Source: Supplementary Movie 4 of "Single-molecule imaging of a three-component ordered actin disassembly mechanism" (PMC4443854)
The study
The authors use multi-wavelength TIRF microscopy of purified mammalian proteins, with no cells present, to ask how Coronin (Cor1B), Cofilin (Cof1) and AIP1 act on single actin filaments.

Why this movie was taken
To image two of these proteins on the same filament at once. Rabbit muscle actin filaments (10% Oregon-green labelled, green) were grown to about 10-15 µm and tethered to a coated coverslip through sparse biotin-actin. The solution was then replaced by one containing Cor1B-SNAP649 (mouse, far-red dye, shown blue) and Cy3-Cof1 (human, shown red); AIP1 is not listed for this movie. Blue or red signal on a filament reports bound labelled protein; only about 30% of each protein carries dye. Three panels, left to right: merge, Cor1B-SNAP, Cy3-Cof1. The movie opens with a panel-label card. Flow-in is time 0 in the matching figure; the printed clock ends at 05:00 (min:s). Frame interval and protein concentrations are not stated for this movie. Scale bar 5 µm.

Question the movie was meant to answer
When and where does each of the two proteins appear on the filament, and how do their signals change relative to each other over time?

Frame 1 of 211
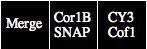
The system is a minimal actin-turnover reaction rebuilt from purified proteins. Its track is the actin filament, a two-stranded helix of subunits that hydrolyse ATP and release phosphate as they age. Cofilin is known from other work to bind ADP-actin side by side and cooperatively, over-twisting the helix; filaments then tend to break where cofilin-decorated and bare stretches meet. Coronin also binds filament sides, but in other studies it prefers younger ATP or ADP-Pi actin, and it has been reported both to shield filaments from cofilin and to help cofilin disassemble them.

Putting Cor1B-SNAP and Cy3-Cof1 on the same filament tests how these roles fit together: Coronin could come first and prepare the lattice, the two could load together, or they could compete for sites. Loss of one signal as the other grows would suggest displacement, although bleaching would have to be excluded. Because only about 30% of each protein is labelled, a dark stretch need not be bare. Without AIP1, any severing would have to come from these two proteins or from the filament itself.

This opening card names the panels and shows no filament, so neither binding nor filament integrity can be judged yet.

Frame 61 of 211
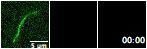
The actin filament is intact and carries no detectable Coronin or cofilin at flow-in: it runs as one continuous, gently curved line of roughly 12 µm, while the Cor1B-SNAP and Cy3-Cof1 panels are dark at 00:00. Signal that later builds along this line can therefore be read as new binding. A few coloured specks beside the filament in the merge have no counterpart in the single-protein panels, so they are not evidence of binding.

The filament's fainter end probably sits a little higher in the evanescent field or is held by fewer tethers, since sparse biotin-actin anchors leave stretches free to move; it does not show thinning or loss of subunits. The nucleotide state is not visible, but filaments grown to this length before flow-in are probably mostly ADP or ADP-Pi actin, with the youngest subunits near the barbed end. That mix could offer sites to both proteins, and which one loads first is still open.

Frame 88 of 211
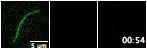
The filament has gone almost a minute after flow-in without either protein accumulating on it to a level I can detect: the filament's line stays dark in both single-protein panels to 00:54, with at most a hint in the Coronin panel near mid-filament that is too weak to call binding. Cy3-Cof1 does show once, at 00:40, as a bright spot lying off the filament that is gone by 00:48. Cofilin has therefore reached the field well before it coats the filament, which argues against slow mixing as the whole cause of the delay.

A lag would fit cofilin's known cooperativity, since the first contacts are short-lived and domains grow only once neighbours bind. Coronin may also need time to fill sites at this concentration. Single molecules may be visiting the lattice below the display threshold.

The filament remains continuous, with no break or lasting shortening. Its fainter end reaches further out at 00:28 and then returns, which supports the loose-tether reading: this is thermal motion, not growth and loss. The dimming of actin is probably bleaching, as no subunit loss is evident. Which protein loads first is still unresolved.

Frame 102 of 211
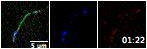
Coronin is now loading onto the filament, and cofilin follows by several seconds to about twenty, in much the same regions. Cor1B-SNAP first shows at 00:58 as weak patches near the two ends, and from 01:00 to 01:14 a fainter, unsteady patch also reaches into the middle. The patch near the better-anchored end persists, brightens from 01:08 and spreads to the tip by 01:22, so this is accumulation rather than passing visits. Cy3-Cof1 stays near noise, with a faint recurring spot by the looser end from 01:04, until 01:22, when it marks stretches overlapping or adjoining both Coronin patches.

The order suggests that Coronin recruits cofilin or makes the lattice more receptive, and so far argues against simple exclusion. But cofilin's independent, cooperative lag or a less sensitive Cy3 display could give the same sequence. Patchy loading probably reflects local seeding and spread; lattice age may contribute.

Actin looks weak just inside the looser end at 01:18–01:22. That could be an early break, but a loose segment lifting out of the evanescent field is equally possible.

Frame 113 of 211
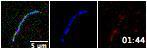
Coronin now coats most of the filament while cofilin remains sparse, so the two proteins fill the same lattice at different rates. Cor1B-SNAP was concentrated in the two end regions until 01:26, with only faint, intermittent signal between them. It then strengthened along the middle from 01:28, linked the patches by 01:32 and grew unevenly to 01:44. The middle lights up at several places within seconds, which fits many independent binding events better than a single front creeping inward, though video compression may sharpen the step.

Cy3-Cof1 flickers along the filament and by 01:40–01:44 is clearest in the lower third and near the bend, on stretches Coronin already occupies. This supports co-occupancy at this resolution; recruitment is still unproven. At the better-anchored tip, Coronin falls to about half between 01:26 and 01:38 and has largely recovered by 01:44, without a clear matching gain in cofilin, so this looks like reversible binding or flicker rather than displacement.

The actin is continuous again across the weak stretch by 01:30, so the suspected early break was probably a segment lifting away from the surface.

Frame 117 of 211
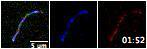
Cofilin is now catching up with Coronin, extending from two patches to a faint, beaded line along most of the filament. Cy3-Cof1 appears weakly toward the looser end from 01:46. It also fills the stretch between the lower third and the bend, and is most continuous at 01:52. Gains at several places suggest that new cofilin clusters form on Coronin-bearing lattice while existing ones spread, probably through cofilin's cooperativity. This strengthens the case for Coronin-first loading and co-occupancy, although an independent cofilin lag would look the same.

Coronin remains along the filament, but unevenly. It brightens at the better-anchored tip by 01:46, so the earlier dimming there was reversible and no longer supports displacement. Just inside that tip, Coronin weakens where cofilin is clear, then partly returns by 01:52. That could reflect exchange, but is within the frame-to-frame flicker. With no resolved break in the actin, the growing cofilin coat has not yet visibly severed the filament.

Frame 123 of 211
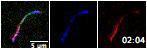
Cofilin is now building a dense domain on the anchored half of the filament, and the two proteins are starting to divide the lattice unevenly. Cy3-Cof1 strengthens from 01:54 in the lower third and by 02:04 forms a nearly continuous stretch from the anchored tip toward the bend. The looser end gains only a faint, flickering signal. Growth next to lattice already occupied by cofilin fits cooperative binding, with each bound molecule making neighbouring sites more favourable.

Cor1B-SNAP still overlaps this domain, but after 02:00 it looks weaker at the anchored tip and mid-filament while remaining strong at the looser end. Uniform bleaching would not produce that contrast, so cofilin may be starting to displace Coronin, perhaps by over-twisting its binding sites. The loss spans only the last few seconds, within the range of earlier reversible dimming, so displacement remains tentative. The actin stays continuous, so this cofilin domain has not visibly severed it.

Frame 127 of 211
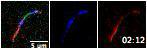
Coronin is now leaving the lattice where cofilin is densest, so the two coats are separating along the anchored half of the filament. Cor1B-SNAP still reaches the anchored tip at 02:06, fades there from 02:08, and by 02:12 is nearly absent from the outer part, while Cy3-Cof1 persists. Coronin instead strengthens just below the bend, where it overlaps the weaker, inner part of the cofilin domain. One region losing Coronin as its neighbour gains it argues against uniform bleaching and supports local displacement, probably because cofilin over-twists the helix or occupies overlapping sites. The tip has recovered before, so the loss needs to last.

The mid-filament weakening noted earlier was reversible and should not count as displacement. At the looser end, cofilin rises from 02:06 to 02:10 beside strong Coronin, then dims by 02:12, so no stable domain has formed there. Actin still spans the protein-poor bend, with no resolved severing.

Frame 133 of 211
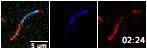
Cofilin now holds the outer anchored half of the filament, while Coronin occupies the middle. Cor1B-SNAP stays faint or absent at the anchored tip throughout 02:14–02:24, longer than its earlier dips, and strong Cy3-Cof1 persists there. This strengthens the case for local displacement, though it does not show whether cofilin evicts Coronin or prevents its rebinding.

Coronin meanwhile bridges the previously protein-poor bend, unevenly from 02:14 and almost continuously by 02:24. Coronin can therefore still load where cofilin is sparse, which argues against general bleaching.

At the looser end, cofilin strengthens from 02:16 and by 02:18 forms a compact domain that lasts, so a second cluster has now established itself there. It still overlaps strong Coronin, as expected if cofilin loads onto Coronin-bearing lattice before displacing it.

The anchored end curves at 02:18 and again at 02:24. Cofilin is known to soften filaments, but loose tethering could explain this. The spot beside the tip at 02:18 is probably off-filament Cy3-Cof1, since no filament length is lost; severing is still not resolved.

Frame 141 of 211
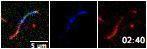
Cofilin keeps the anchored end and now forms a thinner, more continuous coat up to the bend, while Coronin stays largely excluded from the outer tip. Cy3-Cof1 is strongest in the lower third and tapers inward from 02:30, as expected of a domain extending by cooperative binding. Cor1B-SNAP has stayed faint or absent at the tip for about half a minute, which strengthens the case for local displacement. Farther in, a bright Coronin patch and a weaker, fluctuating one still overlap cofilin, so the boundary is a mixed zone.

Coronin's bridge across the bend was short-lived: a gap reopens by 02:30 and largely persists, although little cofilin is visible there. Displacement therefore cannot explain every Coronin loss; unbinding without replacement is possible.

Cofilin at the looser end weakens at 02:38–02:40 while Coronin and actin remain, so that domain is less settled than I suggested. Actin still spans the gap, with no resolved severing; the bright Cy3-Cof1 spot at 02:40 lies off the filament.

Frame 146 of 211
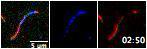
The two-protein pattern has reached a slow, fluctuating phase: cofilin holds the anchored half, Coronin holds the middle and much of the looser arm, and they mix where they meet. Cy3-Cof1 stays strong in the lower third throughout, with a thin extension toward the bend that overlaps Coronin. Cor1B-SNAP reaches faintly into the cofilin domain at 02:42, 02:46 and 02:50 but retracts in between, so the boundary shows no net advance. That flicker could be Coronin exchanging on a mixed lattice, or simply signal near the detection limit.

At the looser end, cofilin recovers from 02:46 and is compact again by 02:50, so its earlier weakening was temporary. It sits toward the outer tip and still overlaps Coronin, but Coronin's brightest part is now about 1 µm nearer the bend than before, a possible start of displacement there. Coronin's gap at the bend narrows by 02:50, but it has refilled and reopened before.

Actin crosses the bend but has thinned to about half its flanking level over roughly 0.5 µm at the inner edge of the dense cofilin domain. Coat boundaries are known weak points where filaments sever (PMC7961102), so this may be early damage there; a short stretch lifting off the surface is the alternative.

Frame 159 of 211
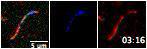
Cofilin has resumed spreading, so the pause described at 02:50 was temporary: its anchored domain now runs through the middle of the filament to the bend. The thin inner extension of Cy3-Cof1 strengthens from 02:54 and is nearly continuous by 03:04, as expected if cofilin cooperatively fills in a sparsely occupied lattice.

Coronin thins over the same stretch, but less steadily. Cor1B-SNAP breaks into beads by 03:04, regains a bright focus at 03:08–03:12, then is weak by 03:16. Just beyond the bend, where cofilin is sparse, Coronin stays strong, which again argues against uniform bleaching and favours local displacement following a period of overlap. The refilled focus suggests that Coronin can still rebind, or persist in clusters, within a mixed coat.

At the looser end, cofilin elongates toward the bend from 03:08, though its link across is intermittent, and Coronin stays brightest on the bend side of that domain. At 03:16 Coronin fades at the outer tip, too briefly to call loss.

The thin spot in mid-filament actin persists at about half the flanking level in most frames. Cofilin is also weaker there, so either subunits or attachment to the surface may have been lost locally; an actual cut is not resolved.

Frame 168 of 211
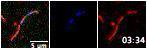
Coronin is now being confined to two islands as cofilin consolidates on both sides of the bend. On the looser arm, Cy3-Cof1 becomes a stronger, compact domain by 03:32–03:34. Cor1B-SNAP reaches into it at 03:22, then is faint there from 03:28, so the outer-tip fading I called too brief now looks more like a second local displacement. Coronin's bend island lies at the inner edge of this domain, partly overlapping it and next to a cofilin gap that has narrowed to roughly 1 µm.

The mid-filament island is different: Coronin returns there by 03:20 and persists despite surrounding cofilin, so a mixed lattice still supports binding or rebinding. Both islands are dimmer by 03:34, to which bleaching may now contribute.

At 03:34 a bright Cy3-Cof1 spot appears just over 1 µm beside mid-filament, and the cofilin coat next to it drops to about 40% for that frame. The actin line does not bend more than in neighbouring frames, but this is where actin was already thin, now below half its flanking level in nearly every frame. The spot could be passing material or a coated piece; the persistent thinning at the coat discontinuity is the stronger hint of damage.

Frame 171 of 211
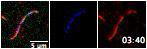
Coronin still reaches lattice that cofilin occupies, and the filament keeps its overall line. By 03:36 the Cy3-Cof1 spot beside mid-filament is gone with no matching loss of filament length, and the narrow interruption in the cofilin coat next to it has closed. Actin at that place has not recovered: it stays below half its flanking level over roughly 0.5 µm, so a small break with both parts held in line by tethers is possible, as is a short lifted stretch.

Cor1B-SNAP fades in the middle through 03:38, then at 03:40 forms a beaded line from the inner anchored half across the bend, reaching faintly into the looser arm. My two-island description was therefore premature, and the second displacement there is less certain. Because the bend patch does not brighten with the middle, a uniform focus or intensity change is unlikely to explain everything; Coronin rebinding within a mixed coat is plausible, but one frame cannot establish it.

Cofilin remains continuous up to the bend, though its looser-arm domain softens slightly. The outer anchored tip stays essentially Coronin-free, still the strongest case for local displacement.

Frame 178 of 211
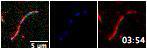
The coats have settled back into a divided lattice: cofilin holds both arms steadily, while Coronin persists mainly in two places, the bend and a patch in mid-filament. The beaded Cor1B-SNAP line at 03:40 was gone by 03:42, so the two-island description I withdrew was closer to the lasting state. The mid patch brightens at 03:48–03:52, then weakens by 03:54 with no matching change in Cy3-Cof1. Coronin can therefore probably exchange within a cofilin-rich stretch, though the signal is near its detection limit. Faint Coronin near the anchored tip at 03:50–03:54 is likewise too weak to call return.

Cofilin's two domains are separated by only about 1 µm at the bend, and Coronin sits on the looser-arm side of that gap, overlapping cofilin's edge. Coronin may slow cofilin's spread there, but a tether or local lattice state could also do so. The looser tip hooks at 03:50 and straightens by 03:52, showing flexibility rather than loss.

In mid-filament, actin has thinned further, to about a third of its flanks in every frame. The two sides stay in line, so this could be a small gap held by tethers, but a short stretch out of the evanescent field is not excluded.

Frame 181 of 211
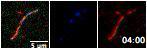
The divided coat is holding: cofilin stays dense from the anchored tip to the bend, and Coronin keeps its most stable site beside the narrow cofilin-poor gap there. Cor1B-SNAP at the bend persists through every frame to 04:00, whereas the mid-filament patch nearly vanishes at 03:56–03:58 and returns by 04:00 while Cy3-Cof1 around it barely changes. This strengthens the idea that Coronin exchanges within a cofilin-rich stretch but stays longer where cofilin is sparser, though the mid patch remains near detection. Faint Coronin also recurs near the anchored tip until 03:58, then weakens, so exclusion there may be incomplete.

At 04:00 the looser arm swings outward and its cofilin domain looks dimmer and patchier, more likely movement out of the evanescent field than unbinding. A Cy3-Cof1-bearing object appears beside the bend in that frame, but the filament loses no matching length, so it is probably drifting material rather than a severed piece. The thin spot in mid-filament actin is still there, at about a quarter of its flanks.

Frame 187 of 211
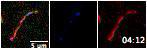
Cofilin's two domains and Coronin's bend site have come through this interval largely unchanged, so the divided coat is more than a passing arrangement. On the looser arm, Cy3-Cof1 stays weak until 04:04, then is a compact domain again at 04:06 as the arm lies flatter. So abrupt a recovery fits movement through the evanescent field better than loss and regrowth, although actin stayed visible in the arm, so brief unbinding is not fully excluded. The domain reaches toward the bend by 04:10–04:12, but its link to the anchored domain is faint, like earlier links that failed.

Cor1B-SNAP marks the bend in every frame, whereas the mid-filament patch brightens at 04:04, partly returns at 04:10 and nearly vanishes by 04:12 inside steady cofilin. That again suggests short-lived Coronin binding on cofilin-rich lattice. Faint Coronin keeps recurring near the anchored tip, supporting incomplete exclusion.

The object beside the bend was gone by 04:02 with no loss of filament. Mid-filament actin remains thin, below half its flanks in most frames, while the two sides stay aligned, so a small cut is possible but not resolved.

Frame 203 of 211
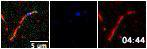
Coronin makes one more brief visit to the cofilin-coated half, then is left almost entirely at the bend. Cor1B-SNAP brightens at the anchored tip at 04:18–04:22 and forms a beaded line through the middle at 04:22, but is largely gone by 04:28, while Cy3-Cof1 along that half barely changes. Cofilin therefore does not exclude Coronin completely; it probably leaves sites that Coronin binds only briefly. The bend patch persists throughout and is compact and bright at 04:44, so bleaching alone cannot explain the losses elsewhere.

Cofilin nearly joins its two domains across the bend at 04:34–04:38. The gap is clearer again at 04:44, but cofilin there is several times denser than at 03:00, and Coronin sits at the edge of the looser-arm domain without having dimmed in step. So Coronin slows cofilin there at most; a local lattice state or tether could also be responsible.

A narrow mid-filament weakening in cofilin varies from frame to frame, but actin beneath it is thin throughout, below half its flanks in nearly every frame. The two sides stay in line, so either a small cut held by tethers or a short lifted stretch would fit. The Cy3-Cof1 spot lasting from 04:28 lies beside a neighbouring cofilin-bearing filament, not this one.

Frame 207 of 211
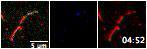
Cofilin's coat opens at the weak point in the middle of its coated half, which makes a cut there more likely without proving one. The coat is one aligned line through 04:50, but by 04:52 Cy3-Cof1 is interrupted, and the inner end of the anchored part is brighter and displaced sideways by about half a micrometre. The actin line has not moved: it keeps its usual course, with the same thin spot it has carried for minutes, no deeper than before.

If the filament was already cut at that spot, one free end could swing between the successive exposures of the two dyes, showing in cofilin but not in actin. A passing Cy3-Cof1 particle beside the filament could also give the bright, offset end. The site marks where the dense cofilin domain long stopped, and filaments are known to sever at boundaries between bare and cofilin-occupied lattice (PMC7961102); none of this shows when, or whether, such a break formed here.

No length is lost from either side. Coronin is not clearly seen at the site, so it has no visible part in this event. Its bend patch dims at 04:52, too briefly to call loss.

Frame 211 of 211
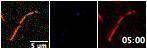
The cofilin coat is again one straight line by 04:54 and stays aligned to 05:00, so the sideways end at 04:52 was brief. Whether the filament is whole remains open. Actin at the same mid-filament site stays at about a quarter of its flanks in all four frames, over roughly half a micrometre, and cofilin there is about half. A cut whose two parts are held in line by tethers would look like this; so would a short, flexible stretch lifted from the surface. No piece separates or drifts away.

Coronin keeps its bend patch to the end, with only a brief, faint mid-filament return at 04:56. Cofilin dims on the looser arm at 04:58 and recovers by 05:00, faintly approaching the bend.

Overall, Coronin appeared first, cofilin loaded on overlapping lattice, then Coronin declined as cofilin spread. This fits Coronin priming followed by local displacement, but this movie has no cofilin-only filament, so recruitment is unproven here, and bleaching may contribute to Coronin's dimming.

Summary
An actin filament offers side-binding sites to two regulators, and its coat changed from mostly Coronin to mostly cofilin over five minutes. The filament was bare at 00:00 and showed no clear binding until 00:58, when Coronin appeared near both ends. Cofilin followed on overlapping regions by about 01:22. Along the whole filament Coronin reached half its maximum near 01:28 and cofilin near 01:58. From about 02:08 Coronin faded at the anchored tip while cofilin persisted and Coronin strengthened nearby. Cofilin then spread inward to the bend by 03:04 and consolidated on the looser arm by 03:34, as expected of cooperative binding, while Coronin's maximum on that arm shifted about 2 µm toward the bend. By 05:00 Coronin remained almost only at the bend, with about a fifth of its peak signal. Where the dense cofilin domain long ended, in mid-filament, actin thinned from about 02:10 and never recovered. The parts stayed in line, so severing is possible but not resolved. Cofilin over-twisting Coronin's sites, or covering them, probably drives the exchange.

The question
The movie answers this clearly for order and partly for mechanism. Coronin becomes detectable first, at 00:58 (frames up to 102). Cofilin follows on Coronin-bearing lattice, and both overlap along most of the filament at 01:52 (frame 117). Their signals then diverge: Coronin declines, first at the anchored tip (frame 127), as cofilin builds (frames 146, 178 and 211). Local Coronin gains beside losses argue against bleaching alone, but it may contribute. A review of work on these proteins describes the same order, with coronin binding first and recruiting cofilin to the same sites (PMC10638096). In the paper's companion movie of Cy3-Cof1 with and without unlabelled Cor1B, cofilin covered the filaments somewhat sooner with Cor1B, though only a few filaments are shown. Recruitment fits, but this movie alone cannot exclude an independent cofilin lag or unequal label detectability.

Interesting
First, Coronin persists at the bend, at the edge of the looser-arm cofilin domain. The cofilin gap beside it narrows from over 2 µm to about 1 µm, and cofilin there grows about threefold after 03:00 while Coronin stays. So Coronin slows cofilin at most; a tether, curvature or nucleotide state may favour Coronin there. The persistence is clear, the cause and the gap's exact width (sharpened by compression) uncertain. Map labelled biotin-actin sites and follow cofilin spread without Coronin.

Second, Coronin briefly returns within cofilin-rich stretches (03:40, 04:22) while cofilin barely changes. A mixed coat may retain short-lived Coronin sites. I am moderately sure, as the signal is near detection. Measure single-molecule dwell times on bare and cofilin-decorated actin, with bleaching controls and swapped dyes.

Third, actin thins to between a quarter and a half of its flanking level over about 0.5 µm where dense cofilin long stopped, and at 04:52 the cofilin coat opens there for one frame while the actin line stays put. Boundaries between bare and cofilin-occupied lattice are known severing sites (PMC7961102), so a cut held in line by tethers is plausible; a stretch lifted off the surface would also fit. In companion movies, filaments with cofilin alone break into shorter pieces while those with cofilin plus Coronin mostly keep their length, and adding AIP1 to both destroys them within minutes, so a lack of obvious fragmentation here is expected. Compare actin and cofilin at such boundaries in controlled flow, where cut ends would separate.

